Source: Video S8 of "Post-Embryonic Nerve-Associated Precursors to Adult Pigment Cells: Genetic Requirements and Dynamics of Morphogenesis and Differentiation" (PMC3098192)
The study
The authors ask where the precursors of adult melanophores (black pigment cells) reside in zebrafish larvae, and how they behave while the adult pigment pattern forms, using markers, dye labelling, mutants and time-lapse imaging.

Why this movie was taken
It is a high-magnification view from the time-lapse series of trunks cut from Tg(mitfa::GFP) larvae during the larval-to-adult transformation and kept in culture. The trunk is seen from the side. GFP (white on grey) is driven by the mitfa promoter and marks cells of the pigment cell lineage. Single panel; an arrow marks one cell to follow. Only selected planes of a z-series are shown and the displayed depth changes during the movie, so cells may appear or blur because of focus alone. The depths concerned are the myotome (trunk muscle) and the hypodermis, between muscle and epidermis. In the methods, images were taken every 20 or 30 min for 18–24 h; the exact interval here is not given, nor is a scale. Genotype is presumably wild type, but the caption does not say.

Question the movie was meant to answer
What does the marked mitfa::GFP+ cell do over time, and does its position or depth in the trunk change?

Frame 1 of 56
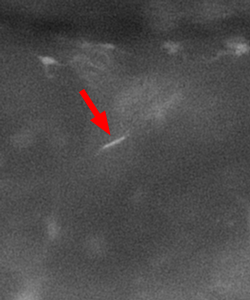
The trunk of this larva is in its larval-to-adult transformation, when zebrafish add a new set of melanophores to build the adult stripes. Mitfa commits neural crest-derived cells to the melanophore fate, but its promoter is also active in unpigmented precursors and some related cells, so GFP reports lineage rather than a finished melanophore. In other work, latent precursors migrate from peripheral nerves, and possibly elsewhere, to the hypodermis between muscle and epidermis (PMC3420941, PMC3098193). The movie asks whether one such cell makes that move.

At the start, the marked mitfa::GFP+ cell is a thin, straight spindle lying obliquely, with a faint process tapering from each end. That shape suggests a cell squeezed along a linear track. It lies along the edge of a faintly textured haze that probably comes from muscle, so the track may be a muscle fibre, a myoseptum or a nerve; none is labelled. It shows no broad, branched body like that of a spread melanophore. Other GFP+ cells sit in a row beside a dark band along one side, called the margin here although it could be the trunk's edge or pigment. Hazy signals elsewhere are probably cells at other depths. One frame cannot show whether the marked cell is moving, or fix its depth.

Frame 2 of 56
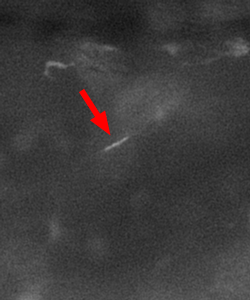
The mitfa::GFP+ cells near the margin are already motile in shape, while the marked cell stays put. Within one interval, probably 20–30 min, the neighbour up and to one side of the marked cell goes from a compact body with short processes to a thin, bent strand, with one arm hooked toward the muscle and another reaching along the margin. Remodelling this fast suggests actin-driven protrusion, with cell body contents redistributed into the arms, as migrating neural crest derivatives often do while exploring. A slightly different focal plane could exaggerate the change, but the altered outline is hard to explain by blur alone.

The marked cell keeps its straight spindle and its angle. Its small shift is shared in size and direction by blurred cells around it, so the tissue drifted and the cell itself did not move. Holding the same line fits confinement to a linear track, though it does not identify that track, and no depth change can be read yet.

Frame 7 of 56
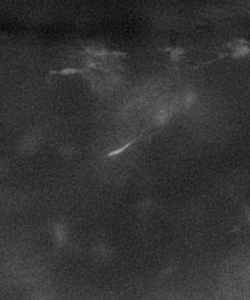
The marked mitfa::GFP+ cell is polarising without yet leaving its place. Its end nearer the tissue margin has drawn out into a longer, gently curved process that points toward blurred GFP+ cells, while the opposite end has become blunt and lost its faint tail. Tissue drift of similar size carries neighbouring spots along too, so the cell body has made little real progress. This lopsided shape probably reflects actin-driven extension at a leading end, with the tail withdrawn. A tilt of the cell or a change of focal plane could also reveal more of one process and hide the other, so outward movement cannot be claimed.

The hooked cell near the margin does appear to move. Its thickened body slides gradually along its own strand, away from the hooked arm, which thins and fades. That fits a body following an established leading process, at a slow pace if these five intervals span roughly two hours.

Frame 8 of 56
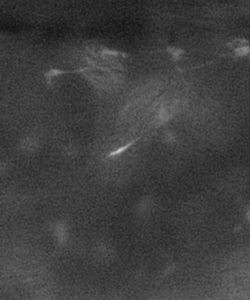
The hooked mitfa::GFP+ cell near the margin reverses direction. Its thick body, midway along the strand in the last frame, now sits about a body length back at the hooked end, where a short arm dips toward the muscle again and a thin process trails behind. This corrects my reading of steady travel away from the hook: the cell probably shuttles along its own strand, with actomyosin contraction shifting its contents between competing protrusions. Neighbouring cells hold position, so tissue drift is not the cause, although sharper detail along the margin suggests a focal change that may help reveal the arm.

The marked cell stays in place and keeps the lopsided shape it had one interval ago. Its marginward process is as long and as bright as before and the opposite end is still short, while GFP brightens mid-body. The asymmetry has therefore lasted, but it is not yet matched by any advance, and the brighter body could come from focus alone.

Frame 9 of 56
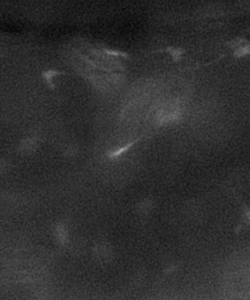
The hooked mitfa::GFP+ cell completes its reversal by gathering itself at the hooked end. The long process that trailed along the margin has shrunk to a short stub within one interval, while the body has become a compact wedge and the arm dipping toward the muscle has thickened. This fits loss of adhesion at the trailing end and actomyosin contraction pulling its contents into the body, leaving the hooked side dominant. Part of the strand may simply have left focus, since fine detail nearby also softens, but the fuller body and arm suggest real redistribution. It supports shuttling between competing protrusions, though one retraction does not show a lasting choice of direction.

The marked cell holds its position and angle, with its marginward process still present. The whole cell dims by about a third and looks broader, and its opposite end turns hazy with it. A loss at every point of the cell favours a slight change of focus over withdrawal of one end. No outward move or depth change is evident.

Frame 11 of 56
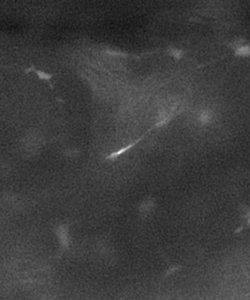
The marked mitfa::GFP+ cell still holds its position, but its marginward process now seems to run much further along the same line. A thin thread continues from it to a hazy GFP+ patch, itself stretched along that axis. This suggests a shared linear track: either one long process, or a second pigment-lineage cell lined up behind it. The extension cannot be called growth, because the cell sharpened and a round GFP+ blur appeared beside the patch within one interval, which points to a focal change. The opposite tail has also returned, again favouring focus over polarisation.

The once-hooked neighbour has changed direction again. Its wedge flattened, then became an oblique spindle with a new process on the side away from the marked cell, while the arm toward the muscle thinned to a thread with a separate spot further along, perhaps a swelling on the same process. So the muscle-side arm did not stay dominant; competing actin-driven protrusions probably still steer this cell.

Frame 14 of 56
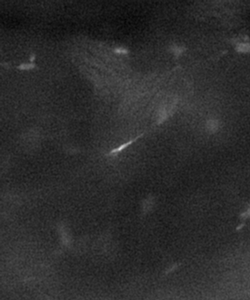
The once-hooked mitfa::GFP+ cell is now translocating, moving about a body length along the margin away from the marked cell. Its new process led, its body followed mostly between the second and third of these four frames, and its muscle-side arm, first drawn out as a tail, is gone. This fits actin-driven protrusion at the front with actomyosin retraction behind. A short branch has since sprouted toward the margin, so the cell is still probing and may turn again. A second margin cell gathers from a thin strand into a compact body in one interval, either by retraction or because its process left focus.

The marked cell keeps its spindle and angle, and its small shift is mostly shared tissue drift. The thread joining it to the hazy GFP+ patch fades to a gap while the patch stays, which slightly favours two aligned cells over one long process, though overall dimming could hide a thin link. Its neighbours' motility suggests the explant remains permissive, so its stillness is probably local.

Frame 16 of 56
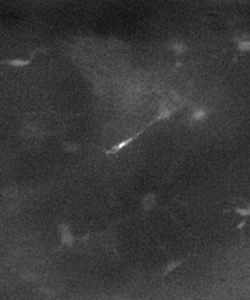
The marked mitfa::GFP+ cell is remodelling its end away from the margin while its body stays put. That end, a single taper before, splays slightly and then resolves into two fine prongs enclosing a dark gap, while GFP concentrates mid-body. This probably reflects actin-driven probing around a fibre or other obstacle, though sharper focus could reveal a fork already there. The thread to the hazy GFP+ patch is back, and the patch now tapers into it. Because the nearby round cell sharpened at the same time, the earlier gap was probably a focus effect and is weak evidence for two cells; one long process or two cells meeting on a shared track both remain possible.

The once-hooked cell continues away from the marked cell, its body flattening and advancing in the last interval. Its margin branch now trails as a thin, curved process, so that branch did not redirect it. The compact margin cell splits into two spots, then vanishes, most simply by leaving the displayed depth.

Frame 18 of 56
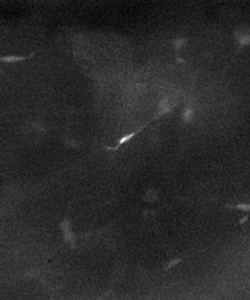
The marked mitfa::GFP+ cell resolves its fork by losing one prong and keeping the other. Both prongs persist through the first interval, the straighter one already shorter. By the second only the other remains, as a thin, kinked process, while GFP gathers in a shorter, plumper body. This fits actomyosin retraction drawing contents forward while the kept process stays anchored, its bend perhaps following a fibre edge off the main track. After allowing for shared tissue drift, the body has inched marginward along its axis while the process tip stays put: a hint of traction, too small to call migration. The thread to the hazy GFP+ patch is faint but still traceable, so one cell or two remains undecided.

The round GFP+ cell beyond the patch shifts about a body width toward it, mostly in the first interval, and elongates. Neighbours do not share this jump, so it probably moved, although a new plane could expose another part of it. The once-hooked cell keeps moving away, its trailing process shortening.

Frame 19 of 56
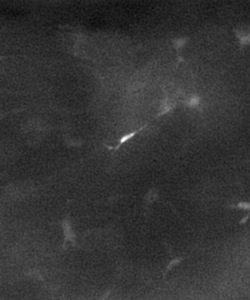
The round mitfa::GFP+ cell beyond the hazy patch keeps moving, shifting about a body width toward the margin and rounding up again. Neighbouring cells hold position, so drift does not explain it, though a new plane could expose a different part of the cell. It is no closer to the patch, so the earlier approach was not sustained.

The marked cell's body stays put, without continuing the slight marginward advance. Its far end keeps the single bent process, which now dims at the bend, so that its two legs look almost separate. No second prong has returned; the bend probably dips slightly in depth as the process turns around something. The marginward thread now stops short of the patch's tapered tip. Both sides of this gap are fairly sharp, which favours two aligned cells more than the earlier gap did, but a process dipping in depth remains possible.

The once-hooked cell is almost gone at the field edge, probably by continuing outward, although focus loss could contribute.

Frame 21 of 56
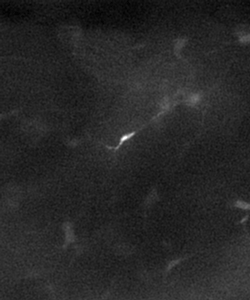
The marked mitfa::GFP+ cell stays anchored while its processes rearrange. The dim point at the bend of its far process fills in, leaving one continuous, sharply bent process, which again fits a process turning off the main track, perhaps round a fibre edge. In the first interval a very faint thread also runs on beyond its tip. GFP bulges a little more where this process joins the body, possibly from contractile redistribution, but the body makes no net advance.

The marginward gap closes in one interval: a faint thread again runs to the hazy patch, and by the end it is stronger on the patch side than beside the marked cell. I gave the earlier gap too much weight as evidence for two cells. The thread may dip in depth, or a second cell may be extending toward this one.

The round cell merely wavers in position, so its marginward movement has not continued. A hazy arc now joins it to the patch, perhaps a process coming into focus. Nearer the margin, another GFP+ cell loses the separate spot on its stalk as its body lengthens that way, suggesting either process retraction or a change of plane.

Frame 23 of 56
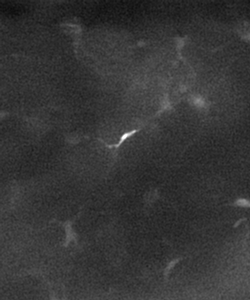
The marked mitfa::GFP+ cell stays anchored but reaches further on its bent side. Its far process becomes more distinct in the first interval, then thickens beyond the bend, where a faint thread points toward a hazy GFP+ spot. A second, short and faint branch leaves the bend itself and points away from the margin. The body lengthens by about a fifth without widening, as if actin-driven extension were drawing contents out along both ends, although better focus could reveal threads already there. With processes at both ends and almost no net advance, the cell is probably probing rather than migrating.

Marginward, the link to the hazy patch first strengthens beside the marked cell, then fades there as the patch's own taper returns. This alternation suggests a thread crossing the displayed depth at different points, so one cell or two remains unresolved.

Nearer the margin, the GFP+ cell whose stalk had shortened now shows a long, curved process directed toward the round cell. It appears progressively over both intervals, consistent with outgrowth, but other cells also show new fine branches, so a depth change probably contributes.

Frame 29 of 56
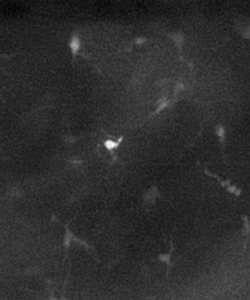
The marked mitfa::GFP+ cell has started to migrate, around the bend and away from the margin. Its marginward process shortens first, then GFP passes into the bent process. Midway the cell is two-lobed, as if its body were squeezing past a constriction, and it ends as a rounded body beyond the bend with a short, hooked tail. Nearby GFP+ cells do not share this shift of about a body length, so drift is not the cause. Probably the bent process gripped ahead while actomyosin contraction emptied the rear; I was wrong to read it as mere probing. Fine processes now radiate from the body, perhaps testing a less confined space, but its depth remains unreadable.

The hazy patch stays behind, which now favours a separate cell. The round cell beyond it vanishes in the last interval as a compact cell appears further inward: a fast move or a plane change. Near the margin, another GFP+ cell gathers into a compact body and shifts inward, so motility is not limited to the marked cell.

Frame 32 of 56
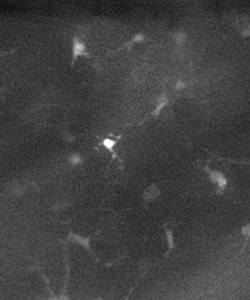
The marked mitfa::GFP+ cell has paused beyond the bend and is changing from a linear migrator into a multipolar, probing cell. Its thick hooked tail still holds much of the GFP one interval later, then thins as the body becomes compact, probably because actomyosin contraction draws the rear inward. A long curved process toward the margin appears and is shortened or lost within an interval, while the opposite, beaded process extends further. This fits competing actin-driven protrusions in a less confined space, perhaps at a tissue interface, but star shape alone does not show entry into the hypodermis. The hazy patch keeps its place and its thread toward the marked cell, further supporting a separate cell.

Further along the trunk, a beaded GFP+ strand becomes a bulky, lobed body in one interval, then inches toward its retained process. That suggests contents gathering before traction. The compact cell just marginward vanishes at the same moment, so entry from another depth or an approach by that cell could also contribute.

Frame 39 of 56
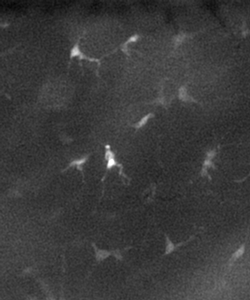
The marked mitfa::GFP+ cell ends its pause with a second step away from the margin. Its beaded process first lengthens and forks into two long branches while the other short processes shrink and the compact body stays still. Only in the last two intervals does GFP pass into the stem of the fork, leaving the body near the branch point and a small bright knob behind. This again looks like two-stage migration: a leading process probably gains adhesion, then actomyosin contraction pulls the body forward. The fork leaves the next direction open.

The hazy patch proves to include a separate cell. A spindle advances from it along the marked cell's former track, leaving hazy signal behind, which supports a shared path and corrects my view that the patch was stationary.

Further along the trunk, the bulky cell curls, then stretches toward the margin. A blurred neighbour beside the marked cell becomes a sharp, branched spindle, probably partly because the displayed depth changed. Both now appear in focus, but entry into the hypodermis remains unproven.

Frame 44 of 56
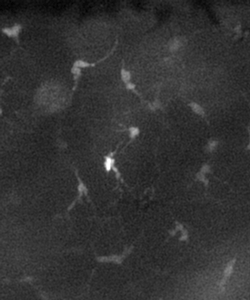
The marked mitfa::GFP+ cell has stalled after its second step and is reworking its attachments. It first draws in the rear knob, then lengthens toward the margin and becomes compact again with almost no net advance. Of its forked front, only the branch on the side away from its spindle neighbour remains clear, suggesting that one adhesion has outlasted the other, although focus could hide the lost branch.

The following cell inches along the shared path and rounds up, but its process extends further, appearing to reach the marked cell before that cell becomes compact. Overlap in depth could mimic contact. The spindle neighbour and a margin cell repeat the process-first migration, both moving away from the margin.

A depth cue now appears. Beside the dim GFP+ cell just ahead, thin dark processes have come into view, and the dark margin resolves into jagged, star-like outlines. Both resemble melanin in melanophores, which would make the margin a row of pigmented cells. The displayed plane has therefore probably reached a pigmented layer, and the marked cell is sharp in it. That supports a hypodermal position, but a changed plane alone does not prove that the cell rose.

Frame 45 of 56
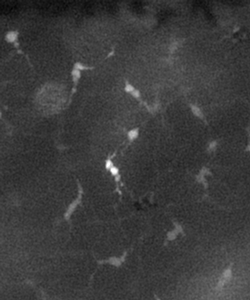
The marked mitfa::GFP+ cell ends its stall by pouring into the branch it kept. Its compact body becomes two bright lobes in one interval, the new one at the base of that branch. The same two-lobed shape preceded its first step, so actomyosin contraction is probably pushing contents past a narrow point toward an anchored front. Two daughters of a division would look similar, and only later separation or fusion of the lobes can decide. The rear lobe has barely moved, so a third step has only begun.

The following cell stays put and loses its side processes, keeping its thread toward the marked cell, so it is not yet advancing behind it.

The spindle neighbour shifts most: its body empties into the inward arm, which becomes thick, leaving a thin tail. The two-lobed margin cell also advances along its process toward the hazy patch. Another margin cell rounds up and shows a new inward process, possibly the start of the same sequence. Depth remains unreadable.

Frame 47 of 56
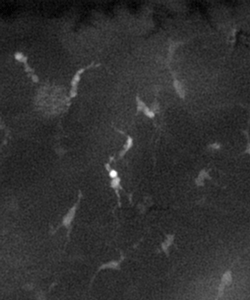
The marked mitfa::GFP+ cell carries its third step forward by emptying its rear. Its rear lobe thins in the first interval to a short, kinked tail, while the brightest rounded mass settles where the front lobe had been and a dimmer lobe forms ahead. This staged transfer fits contraction pushing contents past a narrow point. It weakens the division reading, since no daughter stays behind, but does not exclude it.

The following cell resumes its advance. It first sends a thick process inward, then its body elongates into it, leaving a thin tail. The two cells' processes briefly lie side by side rather than end to end, so the thread I assigned to the follower was probably partly the marked cell's tail.

The two-lobed margin cell pours into the hazy patch, and the rounded one confirms its process-first move inward. A blurred spindle beyond the patch instead moves toward the margin along a faint strand, so direction is not uniformly inward. Depth remains unreadable.

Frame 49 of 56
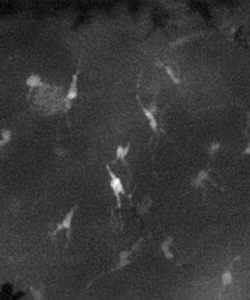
The marked mitfa::GFP+ cell completes its third step as one cell. The lobe ahead fills and brightens first while the rear sphere barely moves, then both merge into a single spindle, with the kinked tail pulled straight behind. This rejoining argues strongly against the division I had left open, and fits contraction moving contents forward while the tail still holds, under tension. Fine threads already extend further inward ahead of it, so it is probably probing for the next anchorage.

The follower also closes up behind its front. Its long body gathers into a wedge, its tail withdraws, and two inward processes now straddle the marked cell's tail, one running alongside the marked cell. That looks like close association, but overlap in depth remains possible.

The former two-lobed margin cell moves past the hazy signal, trailing a beaded tail and leaving the haze behind, so they were probably separate. The blurred spindle still heads marginward. Depth remains unreadable.

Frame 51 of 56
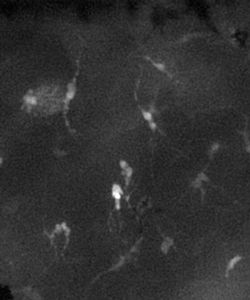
The marked mitfa::GFP+ cell releases its rear. Its straight tail shortens and dims, then is gone, while the body rounds up slightly further forward and the forked threads ahead stay in place. That order fits the rear adhesion failing before the front one, with actomyosin contraction drawing the tail's contents in. The body's centre gains about half a body length, mostly because the rear comes in and hardly because the front advances.

The follower chooses between its two leading processes. It rounds up, loses the one nearer the marked cell's tail, then pours as a two-lobed body into the one running alongside. So it is now passing beside the marked cell rather than strictly following its track, although overlap in depth could mimic closeness. The spindle neighbour, by contrast, loses its tail and spreads its contents over both arms of a fork, probably because neither anchorage has won.

Elsewhere, a rounded cell far from the margin moves marginward along its pre-existing process, and the blurred spindle also continues marginward. Process-guided movement is therefore shared, but its direction is not. Whether any of these cells changes depth remains unproven.

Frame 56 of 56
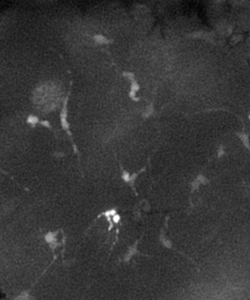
The marked mitfa::GFP+ cell takes a fourth step away from the margin, then becomes multipolar again. Over the first three intervals its contents pass through a two-lobed, stretched body into the base of the waiting fork, and the rear stub withdraws. The body then breaks into bright lobes feeding several beaded branches, including a new sideways one, probably because competing protrusions now share the traction. It ends next to the dim GFP+ cell with thin, dark, melanin-like processes, both in fair focus. That suits a hypodermal position, but focus changes leave its depth unproven.

The follower drops its process alongside the marked cell, rounds up and sends out three arms as the gap widens, so I was wrong that it was passing.

Two cells flank a second, round and granular haze, separate from the patch on the old track; each extends a process away from the margin before its contents follow. The former spindle neighbour gathers behind a long process, while the bilobed margin cell leaves the old patch and reverses into its marginward process. After allowing for tissue drift, the marked cell ends about two and a half of its starting spindle lengths from its start, by repeated process-first steps rather than steady gliding.

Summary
The mitfa promoter labels the melanophore lineage, including unpigmented precursors and related cells, so GFP tracks candidate precursors rather than finished melanophores. Fifty-six frames fit the stated 18–24 h best if the interval was 20 min. In frames 1–23 (about 7 h), the marked cell stayed a narrow spindle on one line beside striated, probably muscular tissue; its body shifted only with the tissue while its far end forked, then kept one bent process. By frame 29 (about 9 h) its contents had passed around that bend. It then paused, became multipolar by frame 32, and stepped again by frames 39, 49 and 56 (the last near 18 h). Each step began with an extended process, followed by two-lobed or staged transfer of the body and rear withdrawal; actin protrusion, adhesion and actomyosin contraction probably drive this cycle. A second GFP+ cell advanced along its former track by frame 39. Many neighbours also moved process-first, in differing directions. The marked cell ended well away from the margin, with beaded branches.

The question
Partly. The movie shows clearly that the marked mitfa::GFP+ cell leaves its starting place: it is anchored in frames 1–23, rounds the bend by frame 29, and ends about two and a half starting spindle lengths away by frame 56 after allowing for drift, changing from spindle to branched. Depth is only inferred, but several cues agree. In frames 1–21 the cell is sharp while most neighbours are blurred, and a striated, muscle-like haze slants roughly as the cell does; that texture then fades. From about frame 40, melanin-like dark processes and a jagged row of melanophore-like outlines come into view, and the cell is in focus with several branched cells. This fits passage from myotome to hypodermis, and the authors point to this movie as a further example of cells emerging from the myotome. However, the neighbours may have moved too, the displayed plane changes, and no tissue boundary is labelled. Full z-stacks with a muscle marker would be needed.

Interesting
1. The follower emerges from the hazy patch along the marked cell's track (frames 39–56). Precursors may share an exit route or follow a leader. The shared path is fairly certain; guidance is a guess. Label nerves, vessels and muscle boundaries, and ablate the first cell to see whether the second still comes.

2. The marked cell becomes two-lobed in passage, then rejoins (frames 26–29, 45–49). Its nucleus or body may be squeezing through a narrow gap, with contraction pushing from behind; in zebrafish embryos, surrounding somite tissue deforms the nuclei of migrating neural crest cells (PMC13661264). The shape is clear; the mechanism is uncertain. Image a nuclear marker with a myosin reporter, and inhibit myosin.

3. The marked cell brightens through much of the movie: its GFP signal is about one and a half times the starting value by frame 10, over two and a half times by frame 27, and at least three and a half times by frame 56, where its brightest parts are clipped. GFP+ cells across the field also become more conspicuous. Rising mitfa expression is therefore possible, but better focus, less light scatter nearer the surface, or display scaling could explain it. The late beading could be stress or early death, though the cell is still extending processes, unlike the dying cells of Video S15, which round up and fragment. My confidence is low. Use a ratiometric reporter, a later melanophore marker such as dct, a death sensor and longer imaging.

